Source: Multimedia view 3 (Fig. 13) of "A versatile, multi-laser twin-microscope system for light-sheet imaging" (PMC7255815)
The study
The authors build a light-sheet instrument with two independently controlled microscopes sharing one set of lasers, and test it on several kinds of specimen.

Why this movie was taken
It is part of the test on neural activity. A live 5-dpf transgenic zebrafish larva carries the nuclear-localized calcium indicator elavl3:H2B-GCaMP6s in its neurons (brighter when calcium rises). The head is held in agarose and the tail is free. Two-photon light-sheets come from three arms, with masks keeping direct laser light off the eyes. Left: dorsoventral maximum-intensity projection of the brain. Right: the same data as a rotating projection, angle printed at the top (0 to 720°). False color appears to show intensity, dark blue low to yellow-white high. The volume, 400 × 800 × 250 µm, is sampled by 52 planes every 2 s (0.5 Hz). The printed clock runs 00:00 to 15:00 (min:s); the caption says a 5-min recording is looped, so it is unsure whether later times are repeats. Scale bar 100 µm.

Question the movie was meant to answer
Where in the brain, and when, does the calcium signal change during the recording, and how finely can it be followed?

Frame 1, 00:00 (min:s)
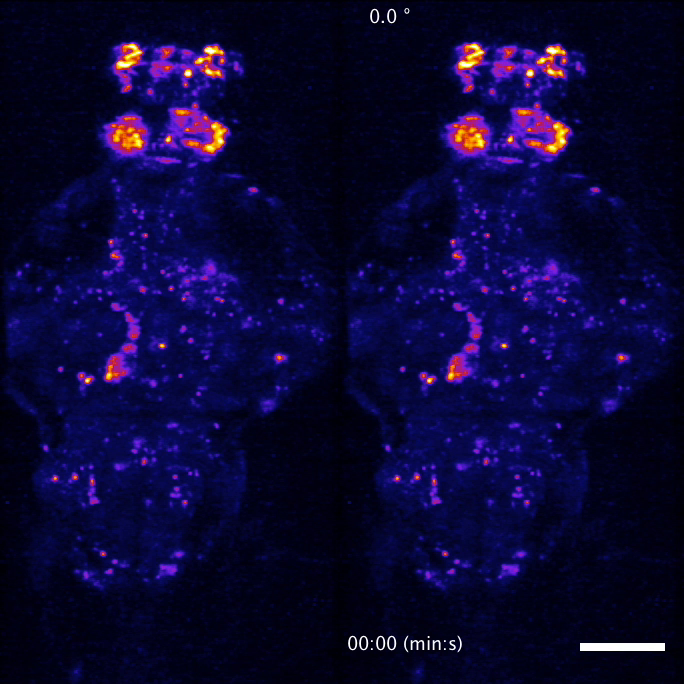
The system is the brain of a living zebrafish larva, whose neurons carry a calcium sensor in their nuclei. When a neuron fires, calcium enters through voltage-gated channels and spreads into the nucleus, where GCaMP6s brightens. Nuclear signals rise and decay over seconds, so a volume every 2 s can follow bouts of activity but not single spikes. Keeping the sensor out of neurites helps separate neighbouring cells, although the projection stacks different depths. No stimulus is described, so the recording probably probes spontaneous activity, perhaps linked to movements of the free tail.

At this first time point, signal is sparse and uneven. It is strongest in the forebrain: patches at the front, probably telencephalon or olfactory bulb, and behind them a pair of rounded, unequally patterned clusters that are probably the habenulae. The broad midbrain is mostly dim, with scattered nucleus-sized spots and a curved chain of bright cells on one side, without an equal partner across the midline; this could be a co-active tectal group. Behind the probable midbrain–hindbrain boundary, small groups lie on both sides of the hindbrain. One frame cannot separate current activity from high sensor expression or resting calcium; later changes in brightness will tell.

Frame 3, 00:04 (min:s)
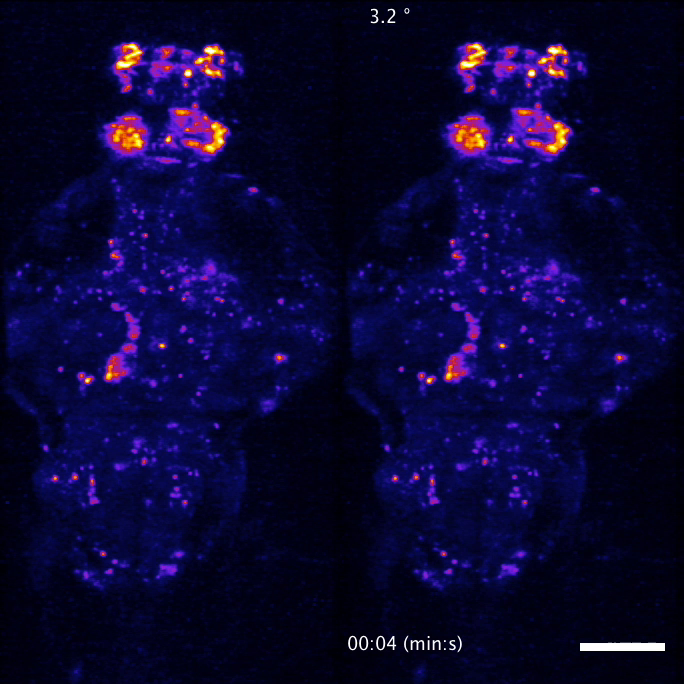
The neurons hold exactly the same calcium pattern as at 00:00, but this says nothing about their physiology. The frames at 00:00, 00:02 and 00:04 show one and the same brain volume: every spot, down to the background noise, is unchanged, while only the viewing angle turns by 3.2°. Two separately recorded volumes would differ at least by noise, so no new measurement was made, or shown, during these 4 s.

The forebrain patches, probable habenulae, one-sided midbrain chain and scattered hindbrain nuclei therefore cannot yet be called steady. In other larvae this nuclear sensor decays with a time constant of about 3.5–4.1 s (PMC8154985), so a truly independent volume after 4 s could have separated brief firing from a lasting state or a high baseline. That choice stays open for the chain and for the forebrain. A brain-wide event starting during this interval could also have been missed.

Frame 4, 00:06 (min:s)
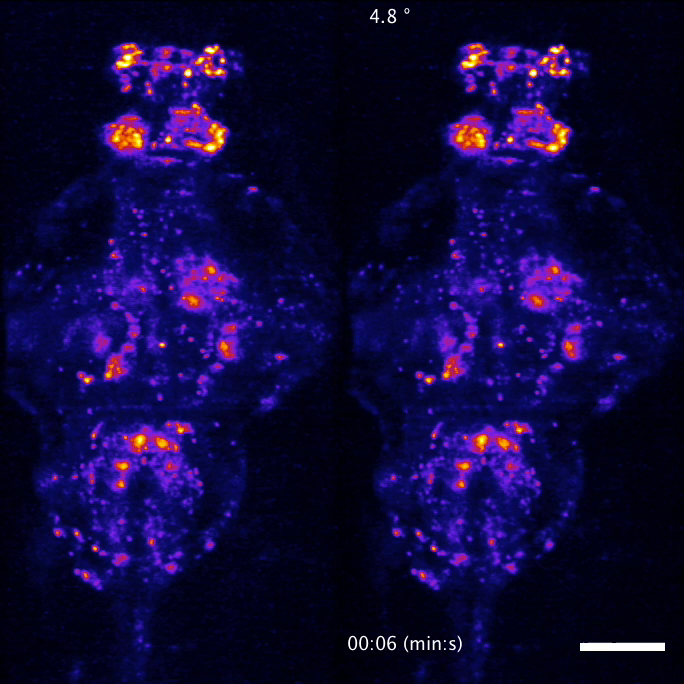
A large coordinated bout of activity has started: many midbrain and hindbrain neurons have raised nuclear calcium since the volume shown from 00:00 to 00:04. Because that one volume was held for three frames, the rise could have begun at any point in up to 6 s. GCaMP6s brightens most just behind the midbrain–hindbrain boundary, in clusters on both sides of the midline. It also rises in paired columns running back through the hindbrain and faintly into what is probably the anterior spinal cord. A broad group on one side of the front midbrain, possibly pretectal or thalamic, brightens much more than its counterpart. A compact midbrain group behind it does the same, and its weaker partner lies beside the chain.

The forebrain patches and probable habenulae change little, and the brain stays in place, so a bulk shift of the head does not explain the rise. Activity reaching toward the cord fits a motor command, perhaps a tail movement, with the asymmetry hinting at a turn; the tail is not in view. Since it comes within seconds of the first frame, the onset of scanning could have provoked it, but that is a guess. The starting site cannot be identified.

The chain does not join in: its rear end dims by about a tenth.

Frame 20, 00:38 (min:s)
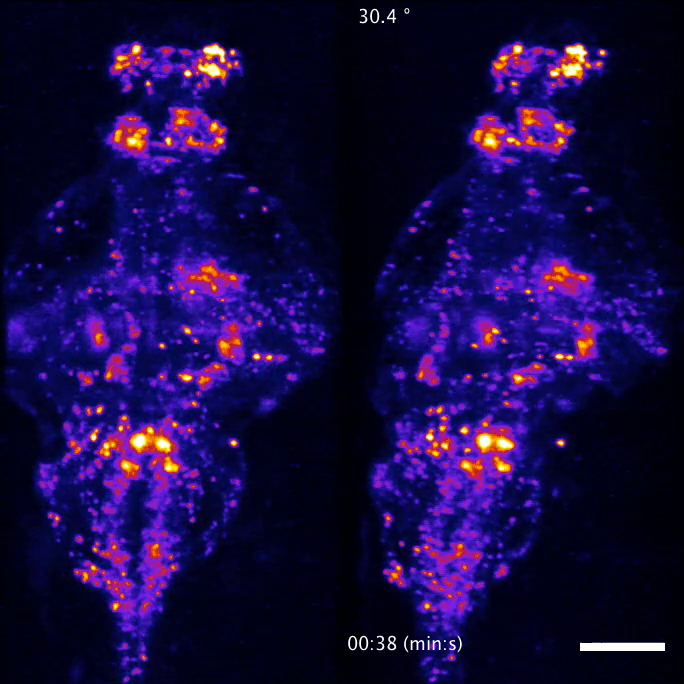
The hindbrain bout has grown, peaked and partly subsided, with the two sides out of step. One column is brightest at 00:10–00:12; the opposite column starts weaker, peaks only near 00:20 and then leads until about 00:34, before the two end level at 00:38. The anterior cord stays bright throughout. This fast rise and slow fall fits a burst of firing with continued or repeated firing in its tail, because nuclear GCaMP6s in other larvae decays with a time constant of about 3.5–4.1 s (PMC8154985), far faster than this.

The neurons do not recover together. Clusters just behind the midbrain–hindbrain boundary keep most of their signal while the columns lose half or more, suggesting persistent activity there, although display saturation could hide some decay. In other larvae, a turn-biasing circuit in the anterior hindbrain stays active for 5–10 s after a turn and inhibits the other side (PMC4841782); whether these cells belong to it is a guess.

In the midbrain, the asymmetric front group keeps its front part active while its rear fades, and its weaker partner peaks around 00:12 and then fades slowly. One front forebrain patch brightens clearly while the other holds or dims slightly, so forebrain signal is not simply fixed sensor expression.

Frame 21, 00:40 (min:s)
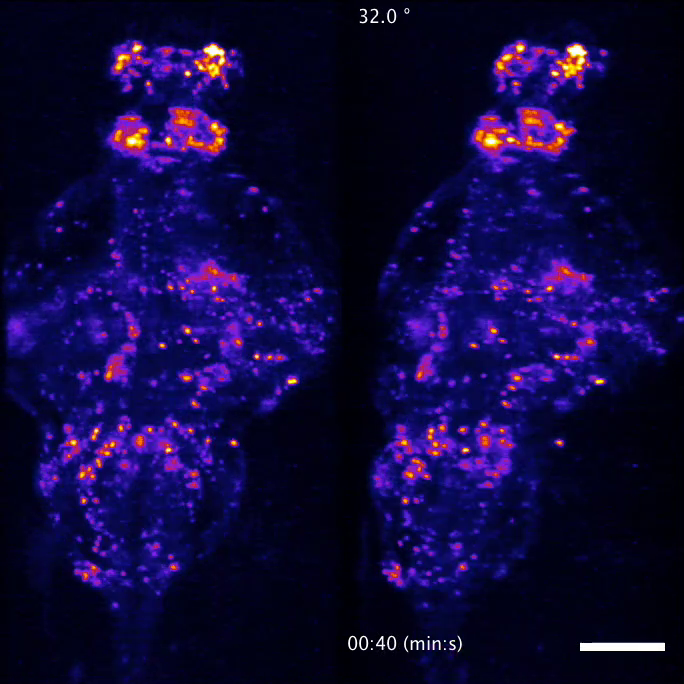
The hindbrain bout has vanished in a single step: the paired columns and anterior cord lose about 75–90% of their GCaMP6s signal above baseline, and the very bright clusters behind the midbrain–hindbrain boundary about 70%. The deep midbrain groups lose less, and the asymmetric front group keeps well over half. The forebrain patches and probable habenulae stay bright and the brain does not move, so lost excitation light or a bulk shift is unlikely.

The hindbrain loss is faster than the sensor should allow. With a decay constant of 3.5–4.1 s (PMC8154985), it would take roughly 4–8 s even if all firing stopped at once, and these cells had faded only slowly before. Either the display exaggerates the drop or a few seconds are missing between these volumes. The gap, if real, is probably short, because the forebrain and habenulae changed no more than they commonly do within a few seconds.

Other neurons gain signal. An arc of nuclei in the front hindbrain on the chain's side lights up, with a few at the matching place opposite, and a cell at the rear midbrain edge and one spot in the front of the chain also brighten. A different activity pattern has therefore begun, although some of the opposite nuclei may merely be unmasked as brighter neighbours fade.

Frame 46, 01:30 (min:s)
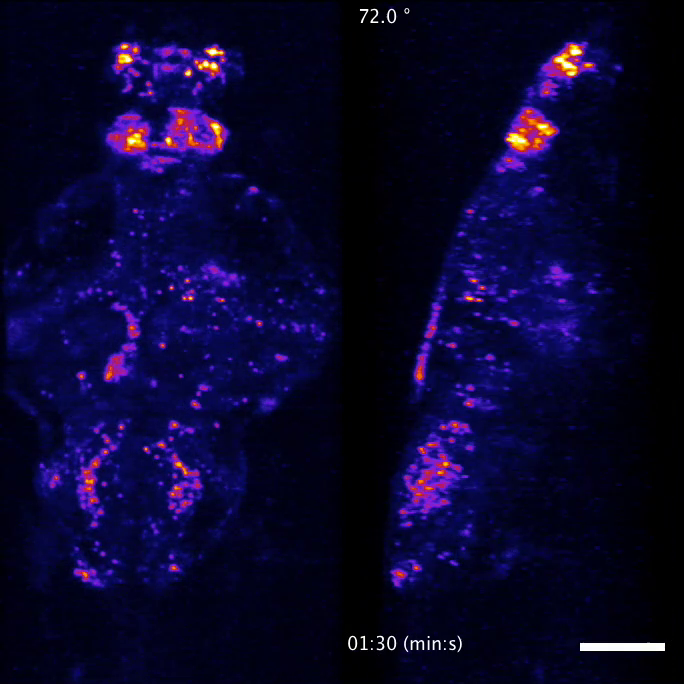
The hindbrain changes over from the fading bout to a second, longer-lasting pattern. Within 8 s the neurons near the midline just behind the midbrain–hindbrain boundary lose most of their signal, while two curved columns farther back and more lateral brighten together, the chain-side one earlier and slightly more. The columns are brightest around 00:50, hold until about 01:10, and by 01:30 have lost between a third and a half of their signal above baseline. That is still many times slower than nuclear GCaMP6s decay, so firing continues and tapers. Unmasking cannot explain them, because the columns gain light after the bout signal around them has gone.

The near-side view places these cells dorsally, perhaps in the cerebellum or dorsal hindbrain. With the deep midbrain groups dimming and the cord dark, they may be neurons suppressed during movement and released afterward; that is a guess.

The midbrain chain lies along the dorsal surface and has varied by only about a tenth since the start, favouring a high baseline, or even fluorescence that is not neuronal, over bout-linked firing. One front forebrain patch weakens by about a third toward 01:30, while the other and the probable habenulae stay bright with local changes.

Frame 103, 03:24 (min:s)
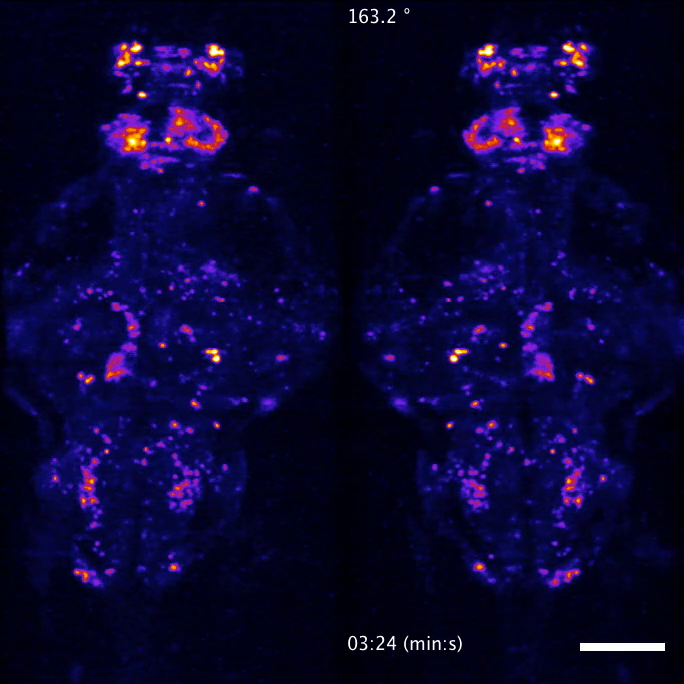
The hindbrain columns settle onto a fluctuating plateau while small groups elsewhere take brief turns. The chain-side column has about the same GCaMP6s signal at 03:20 as at 01:30 and its partner loses about a quarter, the front parts most, with shared dips near 02:24, near 02:54 and again at the end. A lateral hindbrain group beside the chain-side column flares for under 10 s around 02:22–02:26, during the first dip, without an equal partner. Continued firing is needed to hold such a plateau.

The forebrain shows the sharpest change. From about 01:42 both front patches fade together, fall below half by 01:48, and are largely back at 01:50–01:56, while the habenulae and hindbrain barely change. The fall over several seconds fits a shared pause in firing, and the return a sudden restart; lost light would have dimmed everything.

A tight midbrain cluster, probably tectal, switches on at 03:20 on the side opposite the chain and is very bright within 4 s. In other larvae, tectal neurons fire spontaneously in compact assemblies even without retinal input (PMC6021757); this could be one. A cell behind the forebrain patches also lights up. One probable habenula has a bright rim around a dark centre, as expected if cell bodies surround neuropil (PMC5670518), which lacks nuclear signal.

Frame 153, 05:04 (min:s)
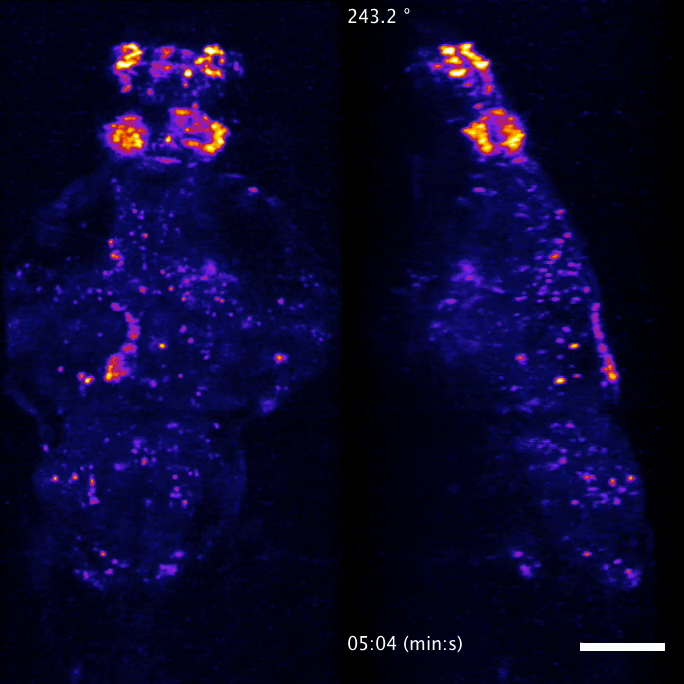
The tectal burst ends while the hindbrain columns fluctuate about their plateau. The cluster peaks at about 03:28–03:32, is at half by 03:40 and is gone by about 03:50. Its decline is close to, though somewhat slower than, the 3.5–4.1 s decay constant of nuclear GCaMP6s (PMC8154985), as expected if a small assembly stopped firing over a few seconds.

Both curved columns recover from the dip near 03:30, weaken again together to a low around 04:24–04:28, and recover part of the way by 04:54. As they reach that low, two front hindbrain cells on the chain's side and one near the midline flare from about 04:22; the longest-lasting fades by 04:46. The columns therefore keep firing, with shared ups and downs rather than a steady decline.

At 05:00 everything changes at once: the columns shrink to a few nuclei, the probable habenulae and front patches brighten, and the cell behind those patches is dark. This is the very volume shown at 00:00, held again for three frames, so the 5-min recording has been looped. The jump says nothing about physiology, and the hindbrain bout should restart identically at 05:06.

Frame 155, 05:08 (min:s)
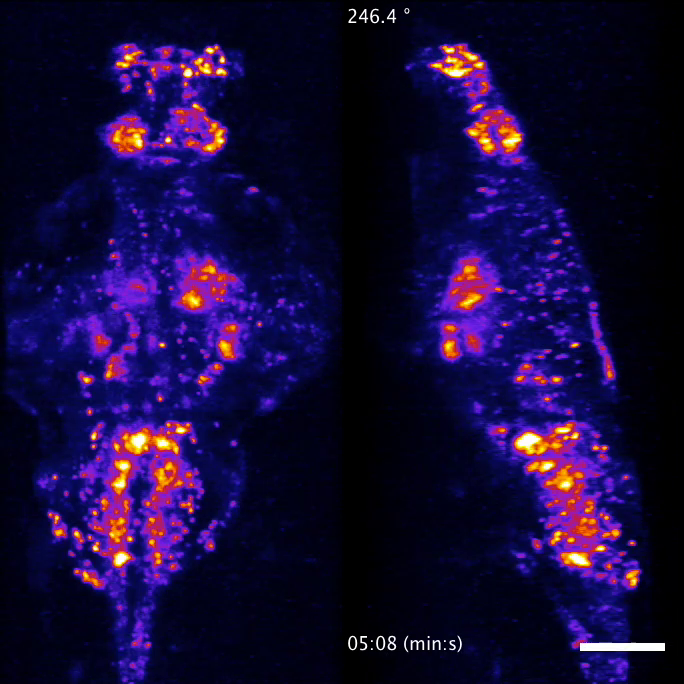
The hindbrain bout restarts at 05:06, as expected from the loop, with the same clusters and lopsided midbrain response; it is the original event seen again, not a second independent bout.

The replay shows how activity builds. At 05:06 the clusters just behind the midbrain–hindbrain boundary and the deep midbrain groups already lead, and scattered nuclei at the rear of the hindbrain are lit too, while the middle of the columns and the cord are faint. By 05:08 both columns and the anterior cord light up strongly. Hindbrain and spinal motor circuits are thus recruited nearly together; a command spreading from front to back is possible, but the slow nuclear sensor and 2-s volumes could make weaker or slower-rising cells merely appear late. The column opposite the stronger midbrain group has the brightest spots, consistent with a turn bias; the tail is unseen.

The side view adds depth. The lopsided front groups and the compact pair behind them, one member beside the chain, lie well below the dorsal surface, so they are more likely ventral midbrain or diencephalic than dorsal tectum or pretectum. The chain itself runs along the surface and is a separate structure.

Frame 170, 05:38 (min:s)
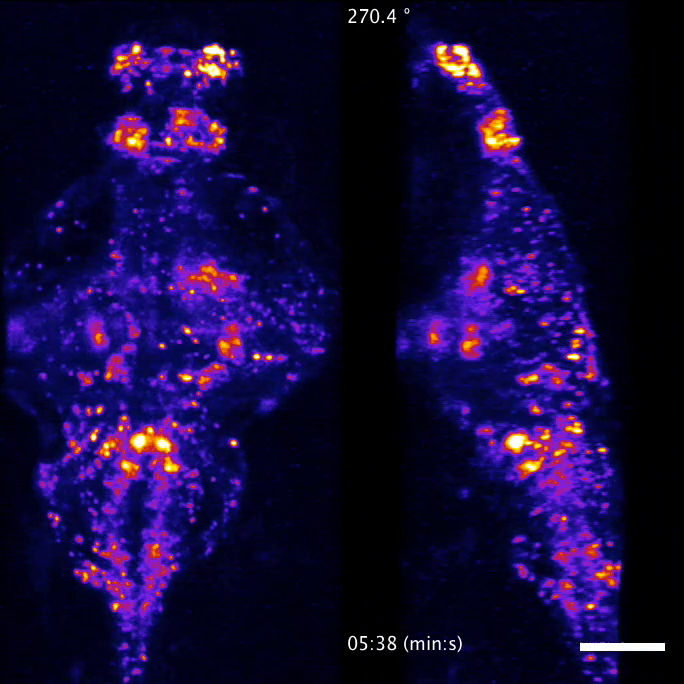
The hindbrain bout peaks and decays again, and since this replays 00:08–00:38, it tests no repeatability but gives a new side view. One column is strongest around 05:10–05:12 and the other around 05:20; both then subside, with the middle stretches falling lowest and some rear nuclei holding on. The front clusters behind the midbrain–hindbrain boundary stay very bright and, seen from the side, sit at the ventral edge of the hindbrain, below the fading columns. Continued firing there is likely, though slow clearance from saturated nuclei could contribute; a raphe or interpeduncular identity is only a guess.

Both sides of these clusters end nearly equal, which weakens the suggestion that they hold a one-sided turn state.

As the columns fade, a few dorsal midbrain cells, probably tectal, brighten from about 05:20–05:24 and remain lit, while the rear of the deep asymmetric group dims. Midbrain activity therefore shifts between populations rather than simply shutting down with the hindbrain.

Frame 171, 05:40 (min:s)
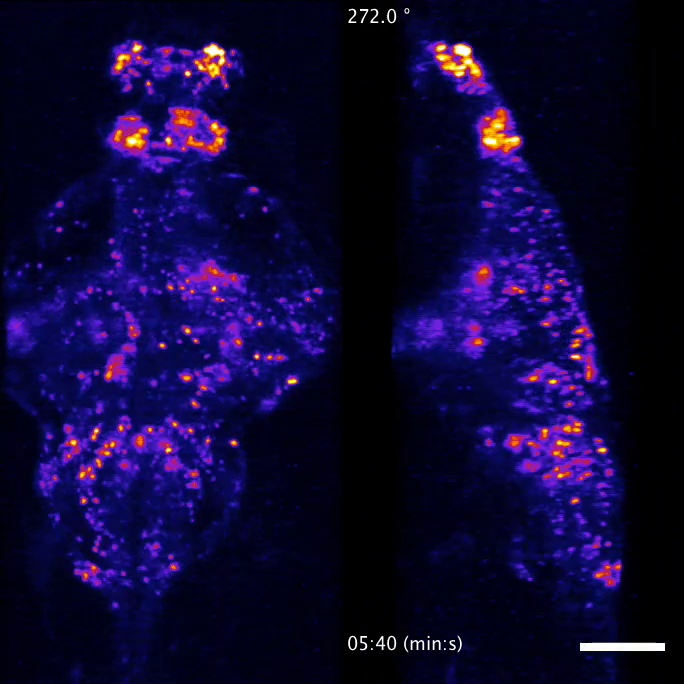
The ventral hindbrain motor-like activity is lost, while dorsal neurons keep or change theirs. This is the 00:40 drop replayed, so it is not a second event, but the side view adds depth. GCaMP6s falls in the ventral clusters behind the midbrain–hindbrain boundary, along both columns and in the anterior cord, and the deep midbrain groups dim too. The dorsal midbrain chain does not dim at all, and a dorsal group at the rear of the hindbrain keeps about two thirds of its signal, which argues against uniform light loss.

In the front hindbrain, an arc of nuclei on the chain's side brightens at sites that were dim and uncrowded, so unmasking is unlikely there; a few nuclei opposite rise more weakly. Some neurons have probably begun firing as the bout population falls silent, though the order is unresolved.

Because the drop recurs at a different viewing angle, it belongs to the displayed sequence, not the rotation. Its speed still outpaces nuclear GCaMP6s decay, so a few seconds of missing time remain likely, and this step cannot reveal how quickly firing stopped.

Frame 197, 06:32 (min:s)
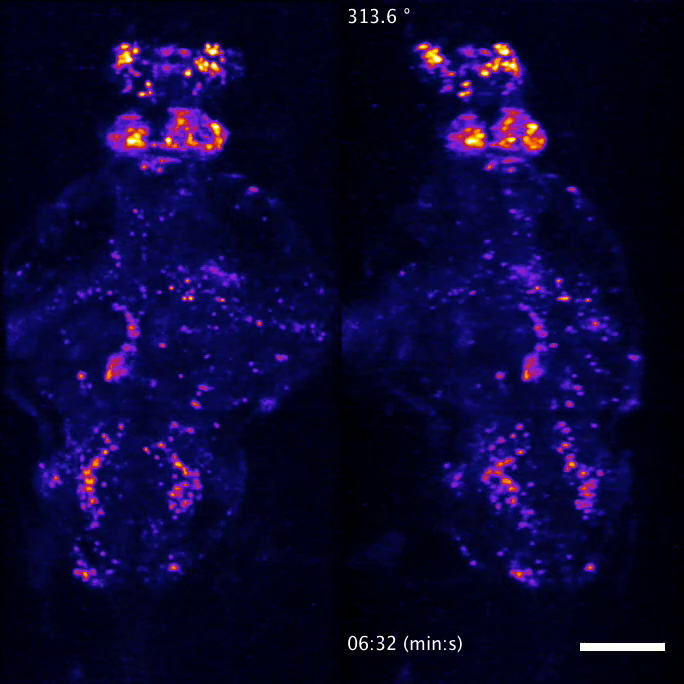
The hindbrain hands over from the motor-like bout to a sustained, two-sided pattern, replaying 00:40–01:32. By 05:48 the deep cells near the midline, behind the midbrain–hindbrain boundary, have lost most of their GCaMP6s signal, while both curved columns have brightened. The oblique view separates the columns and places them in the dorsal part of the hindbrain, above the silenced ventral clusters, so these are different neurons. They hold for about 20 s and then lose a third to a half of their signal by 06:32, still far slower than sensor decay, which implies firing that continues but tapers. Release from inhibition or a shared input could switch on both sides; the movie cannot tell which.

Other regions settle at different rates. The deep asymmetric midbrain group and many scattered midbrain cells fade over tens of seconds, longer than sensor decay alone should take, so their firing probably tapers too. The dorsal midbrain chain persists, arguing against general bleaching.

The probable habenulae dim in parts while small cores stay bright, and one front forebrain patch weakens by about a third while the other holds.

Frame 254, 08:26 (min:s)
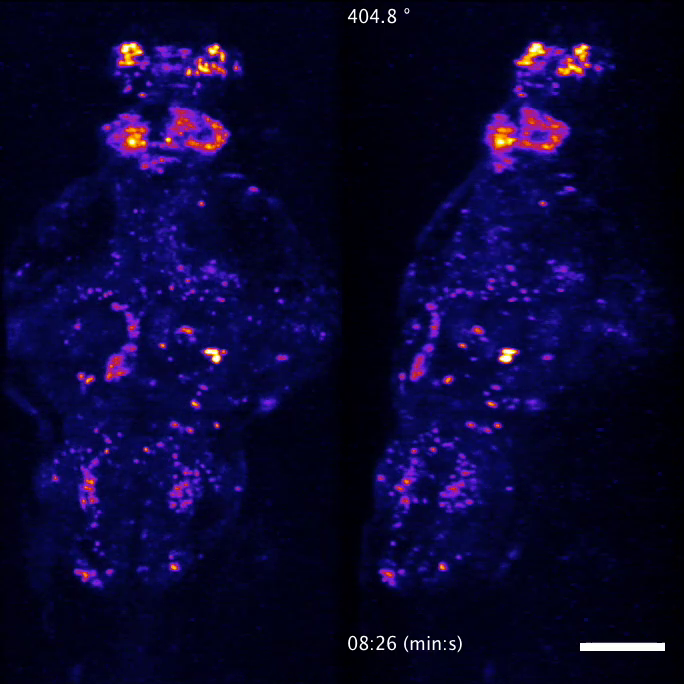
The hindbrain holds a fluctuating two-sided pattern while small groups of neurons take brief turns. This replays about 01:32–03:26, so it is not a second test. Both curved columns dip near 07:24 and 07:54 and partly recover each time, ending in another dip; between dips they lose little, the front parts most. As the first dip reaches its low, a lateral hindbrain group on the chain's side flares at about 07:22–07:26 and has largely faded at 07:28, with no matching rise opposite. That suggests a short burst of firing in a local population.

In the forebrain, both front patches fade together from about 06:42, fall below half at 06:48, and are largely back by 06:56. The hindbrain and habenulae barely change, so the patches probably share an input that pauses and restarts.

In the midbrain, a cell lateral to the chain's rear flares around 08:08; at 08:20 a cluster of a few nuclei across the midline switches on and is very bright by 08:26. The oblique view places this cluster on the dorsal side, away from the deep front group, supporting a tectal assembly. The probable habenula with the dark centre loses its bright cores late in this stretch. These later events do not coincide with the forebrain pause, so separate local circuits probably drive them.

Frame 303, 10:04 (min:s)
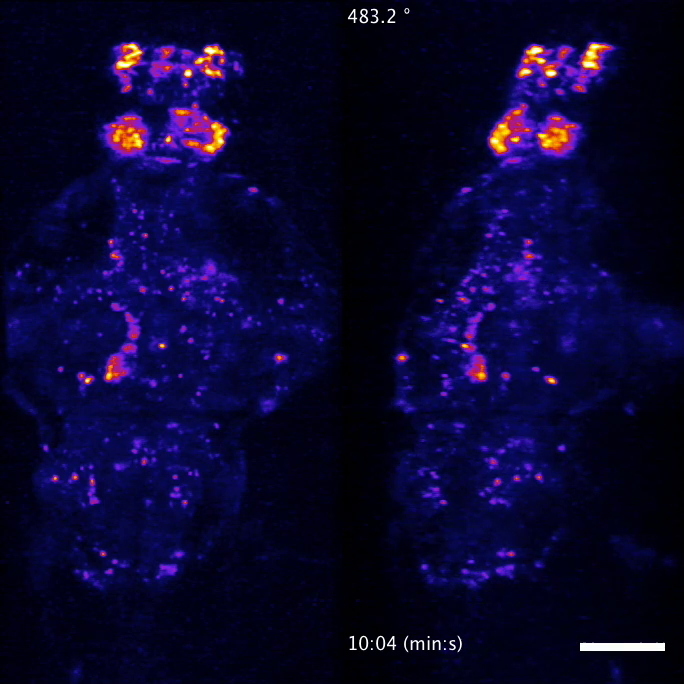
The midbrain's brief assembly switches off while the hindbrain columns waver on both sides, replaying 03:26–05:00. The tectal cluster peaks at about 08:28–08:32, has more than halved by 08:42 and is gone by about 08:50. That fall of under 20 s is only a little slower than nuclear GCaMP6s decay and fits firing that stops, perhaps with a short taper. Other neurons take turns: two neighbouring cells behind the forebrain patches light up repeatedly and at partly different times, and a front hindbrain cell flares from about 09:22 to 09:42.

The nearly edge-on view at 09:16 places the midbrain chain at the dorsal surface and the curved-column nuclei from the surface down to some tens of micrometres. A bright cell near the rear of the chain lies well beneath it and is probably a separate population.

The columns weaken to a low around 09:24–09:28, as that front hindbrain cell flares, and partly recover by 09:50. From 10:00 the columns are almost lost, and the forebrain patches and probable habenulae brighter, because the loop has restarted with its first volume, held for three frames; it is not a brain-wide switch.

